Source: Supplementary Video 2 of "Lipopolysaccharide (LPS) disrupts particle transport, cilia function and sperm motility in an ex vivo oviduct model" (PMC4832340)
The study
The authors use opened pieces of the ampulla (middle segment of the oviduct) from slaughtered cows in diestrus, kept alive in a dish, as an ex vivo infection model. They expose them to lipopolysaccharide (LPS), a bacterial endotoxin, and examine bound sperm, particle transport, cilia beating and gene expression.

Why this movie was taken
It is the representative example of sperm bound to the ampulla epithelium in the LPS condition; Video 1 is the matching untreated control. The ampulla was pre-incubated for 2 h with 10 µg/ml LPS in HEPES buffer, then frozen-thawed, uncapacitated bull sperm were added. Unbound sperm were removed by buffer changes, and sperm were recorded 90 min after addition at 37 °C. Single greyscale transmitted-light view, no fluorescent marker; 40x water-immersion objective. Recordings were made at 100 frames per second for 10 s, 640 x 480 pixels; this file is smaller (206 x 319 pixels, 150 frames), so it is probably a cropped excerpt, and its real frame interval is unsure. No clock or scale bar.

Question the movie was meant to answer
Do sperm bound to LPS-exposed ampulla epithelium move, and if so how?

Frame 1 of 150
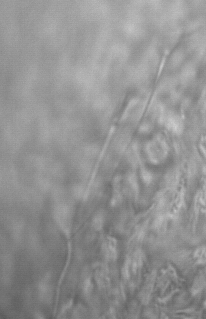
The ampulla is the oviduct segment where fertilization usually takes place, and its folded lining combines ciliated cells, which move fluid and eggs, with secretory cells. The textured tissue along one side is probably the edge of such a fold, bordering the blurred, open lumen. Beside it lie at least three bull sperm, roughly aligned, their slender flagella in partial focus and their heads faint or defocused. The brighter, stiffer stretches behind two heads are probably midpieces, where the mitochondria are packed.

In the bovine oviduct, sperm normally attach by the head: binder-of-sperm proteins on the sperm plasma membrane engage fucosylated glycans and annexins on epithelial cells. The free flagellum, driven by dynein sliding of microtubules, keeps beating, and capacitation later helps release the cell. Here, 2 h of LPS may have altered the epithelium, perhaps through TLR4 signalling, and the sperm have since had 90 min with it. The test is whether these attached cells still beat their tails.

These sperm survived the buffer changes, which suggests attachment, but the head contacts are not resolved. Two flagella are nearly straight and the third gently curved; one frame cannot distinguish immotile tails from tails caught mid-beat.

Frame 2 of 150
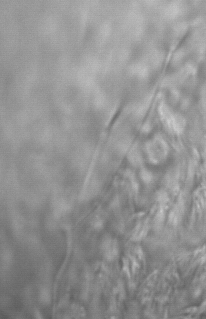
The sperm are shifting and probably rolling while staying in place. The head of the middle sperm, a broad, faint paddle before, is now a thin dark streak just ahead of its midpiece. A bull sperm head is flattened, so this fits a turn about its long axis from face-on to nearly edge-on. The uppermost sperm has moved slightly forward along its own axis and its head is also clearer, while the curved third tail has shifted only a little. A round structure in the tissue stays put, so drift of the whole preparation is unlikely.

No tail has formed a clearly new bend, so these small movements could come from weak dynein-driven beating or from passive rocking. The streaked tufts along the epithelium, probably cilia, have changed their pattern, as expected if they are beating and stirring the fluid. One step cannot separate these causes, and the uncertain frame interval prevents estimating a beat rate.

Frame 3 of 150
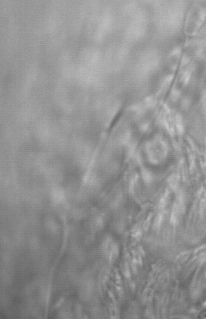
The uppermost sperm is pushed forward along the edge of the fold: its head and neck advance by about half to two-thirds of a head length past the stationary round structure, and the head turns from a dark, edge-on streak to a broad oval. Forward travel with a roll fits a dynein-driven flagellar wave with an out-of-plane component; in mouse sperm the head rolls, or tries to roll, once per flagellar beat and moves both forward and backward (PMC4354980). One step cannot separate free swimming from a forward swing on a flexible attachment, or from a push by cilia. A bull sperm head is about 9 µm long, so at 10 ms per frame this would be far too fast for net swimming but not for a swing within one beat.

The middle sperm behaves differently: its head holds the same spot and edge-on orientation, as expected if it is tethered. The third tail ends at a blurred, rounded head beside the middle sperm's tail; it shifts sideways and its bend softens, perhaps beating or being carried by flow. The ciliary tufts change pattern again, supporting continued beating after LPS, though how normally remains unknown.

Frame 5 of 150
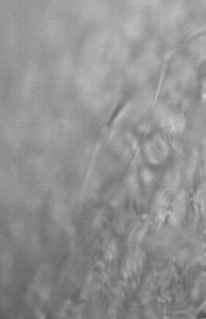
The uppermost sperm is rocking in place rather than swimming away: between frames 3 and 4 its neck slips back by nearly a head length, then holds almost still, while the round structure in the tissue does not move. A head that gives back all it gained is probably loosely held. Its own flagellum could drive the rocking, since heads of mouse sperm also move back and forth while beating (PMC4354980). Beating cilia could do it too, because bovine sperm heads bind oviductal cilia (PMC7536416); these are hard to separate here.

The middle sperm's head keeps its place and near edge-on view, while the stretch behind it goes from straight to gently bowed, consistent with a pinned head and a bending flagellum. The third tail lies almost in line with this midpiece, but it belongs to a separate sperm, whose blurred head sits on the lumen side of the middle sperm's tail. That tail has now blurred, suggesting movement out of the focal plane.

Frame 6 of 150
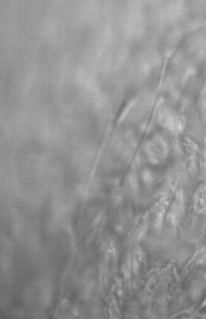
The uppermost sperm is moving its flagellum while its neck holds position, as expected if the head is held and the tail is free. The tail was interrupted just behind the midpiece, but now runs as one nearly unbroken line past the round structure, with its more distal part shifted toward the tissue. That stretch has probably moved into the focal plane, so the motion is partly three-dimensional. Its head now looks like a thin streak, suggesting another roll to edge-on. A short line farther down may be the same tail's distal end.

The middle sperm's neck and midpiece swing toward the epithelium by a small fraction of a head length, while the front of its head barely moves. This pivot fits attachment near the front of the head, although the contact is not resolved. Dynein-driven beating probably contributes, but the nearby ciliary tufts also change pattern, so pushing by cilia or flow remains possible.

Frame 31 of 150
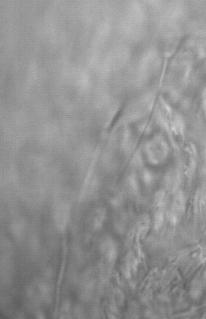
All three sperm remain attached after many cycles. The uppermost sperm makes a repeated excursion with no net progress: it creeps forward along its axis by up to about a head length, then slips back within one or two frames, reaching furthest forward near frames 8, 14, 19, 25 and 30. Its tail is not simply carried as a stiff rod: at frame 24 the distal part is bent into a shallow S, and two frames later it is nearly straight. A bend that comes and goes as the head rolls and advances fits dynein-driven beating against a held head.

Ciliary tufts reach across its tail in several forward phases, so beating cilia may push it as well. The cycle is a little over five frames; if frames are 10 ms apart, that is about 19 Hz, plausible for cilia and close to the 24–26 Hz reported for two free bovine sperm (PMC6199306), so rate alone does not identify the motor.

The middle sperm makes a smaller advance and return of its own, usually about a frame ahead of its neighbour, and its head is edge-on again at frame 31. The third sperm's flagellum points toward the epithelium at frame 24 and toward the lumen by 31. This fits tethered beating, though flow could bend it too.

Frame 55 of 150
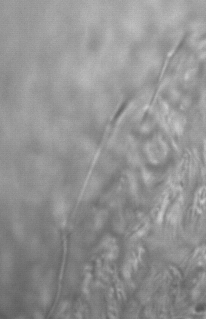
The attachment has lasted through many more cycles, with no sign of detachment, net swimming or slowing: the uppermost sperm still repeats its excursion about every 5.3 frames. It advances over several frames, reaches furthest forward at frame 51, then blurs out of the focal plane and is back by frame 53. Its tail takes the S shape again at frame 35, during the forward phase, as a beating flagellum would.

The middle sperm's excursion is roughly a third of a head length, and its head rolls briefly from edge-on to face-on each time it is furthest forward. It is now in step with its neighbour, both peaking near frames 35, 40, 46 and 51, whereas before frame 30 it led by about a frame. Cilia or moving fluid could couple two sperm, but two separate rhythms of similar length would also coincide for a few cycles, so this brief match does not show a common driver.

The third sperm's flagellum points toward the epithelium at frame 51 and bows toward the lumen at 53. Its head and neck also advance and fall back, apparently faster than its neighbours'. Active beating is likely here, though cilia or flow could contribute.

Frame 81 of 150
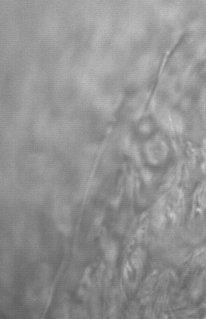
After about five more cycles the sperm are still attached to the fold and moving, with no net progress and no obvious change in amplitude. The uppermost sperm still takes about 5.3 frames per cycle, and its neck is back almost where it was at frame 55.

The sperm are not locked together: each keeps its own rhythm. The middle sperm now cycles in about 4.9 frames, faster than the roughly 5.6 it took up to frame 51, so its lead grows from a frame or less near frame 56 to one or two frames. Its neck drops back between frames 76 and 77, just as the uppermost sperm reaches furthest forward; that one returns only by frame 79. The third sperm cycles faster still, in about four frames. Neighbours with different rates fit flagella that each beat for themselves, though separate ciliary patches could also differ.

The uppermost sperm's neck is bent during the slow advance and straight at the furthest point of this cycle, so it probably works as a hinge. The middle sperm's head fades as it reaches furthest forward and then darkens again, once per cycle, as a roll would produce. The third flagellum points toward the epithelium at frames 71–73 and toward the lumen by 81.

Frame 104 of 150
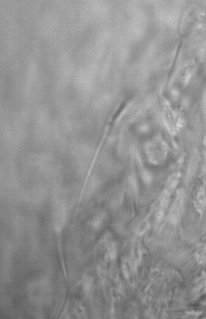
The sperm are still held and moving: the uppermost one advances over several frames and returns within one or two, every 5.3 frames, with no lasting change of place. The timing between neighbours has moved on: the uppermost sperm falls back between frames 99 and 100, and the middle one follows a frame later. The middle sperm gains a little each cycle, so its lead has grown from one or two frames near frame 77 to almost a whole cycle. This steady slip is what two independent oscillators with unequal rates produce, and it does not fit one metachronal wave with a fixed lag.

The third sperm is clearest at frame 102, when its tail and the middle sperm's run separately. Its flagellum leans toward the epithelium through frames 86–92, longer than one advance and return of its own neck, and toward the lumen around 94–96. It then bows toward the lumen at frame 102 and toward the epithelium at 104. Reversals that do not simply follow the neck fit dynein-driven bending, though flow could contribute.

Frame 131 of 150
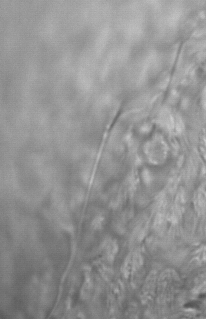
The system is in the same working state after about five more cycles. All three sperm are retained and still moving, with no net progress and no clear change in amplitude; the uppermost cycles every 5.3 frames, the middle one every 4.9 and the third slightly faster.

The third sperm's blurred head joins its tail at a neck that flexes. This neck advances from frame 128 to 130 and falls back at 131, together with the middle sperm's neck. The uppermost sperm is then still near its furthest forward point, so the middle sperm leads again, after the two coincided near frames 115–125. Unequal, steady rhythms are enough to produce this changing order, which therefore does not tell whether cilia or flagella set them.

Within this cycle the third flagellum swings from pointing toward the epithelium at frame 126 to pointing toward the lumen at 131, with a strong bend just behind the neck. Earlier, at frames 106–112, it leaned toward the lumen through more than one neck cycle. This suggests active dynein-driven bending, but I cannot follow a bend travelling to the tip. Because the head tilts too, ciliary pushing on it could swing the tail.

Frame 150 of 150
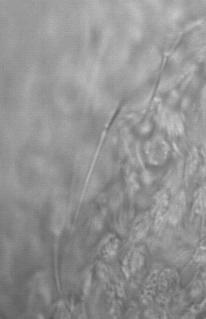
The three sperm are still held at the fold and moving when the movie ends, with no net progress. The uppermost cell moves forward from frame 145 to 147, falls back within one frame, then lingers. The third sperm's neck falls back a frame later and the middle sperm's at frame 150, so the timing has shifted again, as expected from three cells with unequal rhythms.

The third flagellum gives the clearest sign of its own beating. It points toward the lumen at frame 145 but toward the epithelium from 147 through 150, holding that side for most of one neck cycle, while the neck first stays forward and then falls back. A tail that does not simply follow its head, with a rhythm unlike its neighbours', probably has active dynein, though changing flow remains possible.

So LPS has abolished neither attachment nor movement here; whether it altered either needs comparison with untreated tissue.

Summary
In the bovine ampulla, sperm attach mainly by the head, while epithelial cilia beat and the flagellum can bend by dynein-driven sliding of microtubules. Three separate sperm stay at the edge of a fold from frame 1 to 150, with no visible release or net progress. The uppermost cell creeps forward by up to about a head length, then slips back within one or two frames, 28 times at a steady 5.3 frames per cycle. Its head often rolls face-on when furthest forward, and its tail bends into a shallow S in some cycles (frames 24, 35). The middle sperm makes excursions of about a third of a head length and rolls once per cycle, every 5.6 frames until about frame 51 and every 4.9 afterwards. The third sperm cycles in about 4.4 frames, and its flagellum reverses direction (frames 102–104, 126–131, 145–150). Because the rates differ, the sperm slip in and out of step: the middle and uppermost coincide near frames 46–51 and 115–125. If frames are 10 ms apart, these rates are about 18–23 Hz, but that interval is uncertain.

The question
These sperm do move, but in place: they rock, pivot and roll while held, without swimming away. Separate rhythms, rolling once per cycle and bending tails make active flagellar beating likely, most clearly in the third sperm, although no bend can be followed to the tip. Ciliary pushing probably adds to it and cannot be subtracted. The head contacts are unresolved, so attachment is inferred from persistence. In the matching control video, heads are also held and cycles take about 4.4–4.7 frames, but the tails stand out into the lumen and whip through wide arcs, whereas two of the three sperm here lie nearly along the fold with smaller sweeps. One pair of short excerpts cannot show that LPS caused this difference.

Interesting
First, the motor is undecided. Ciliary tufts in this field have rhythms of roughly 3–5.3 frames, overlapping the sperm. What is probably a tuft on the tissue side keeps the uppermost sperm's rhythm throughout, which could be coupling or coincidence; I found none that follows the middle sperm through its change of rate. Adding immotile sperm, or stopping the cilia locally, would test this.

Second, the middle sperm quickens by about an eighth near frame 51 with no clear change in excursion size. Its flagellum may have sped up, or its ciliary patch may have; confidence is moderate for the change and low for the cause. Longer recordings that track head, tail and cilia together would help.

Third, the low posture resembles "lagging" bovine sperm, which bind at a lower angle with reduced tail movement (PMC7536416), and in naturally inflamed oviducts most sperm lie flat (PMC6659645). Whether these sperm belong to that class is a guess; scoring binding angle and tail sweep in many LPS and control sperm would test it.

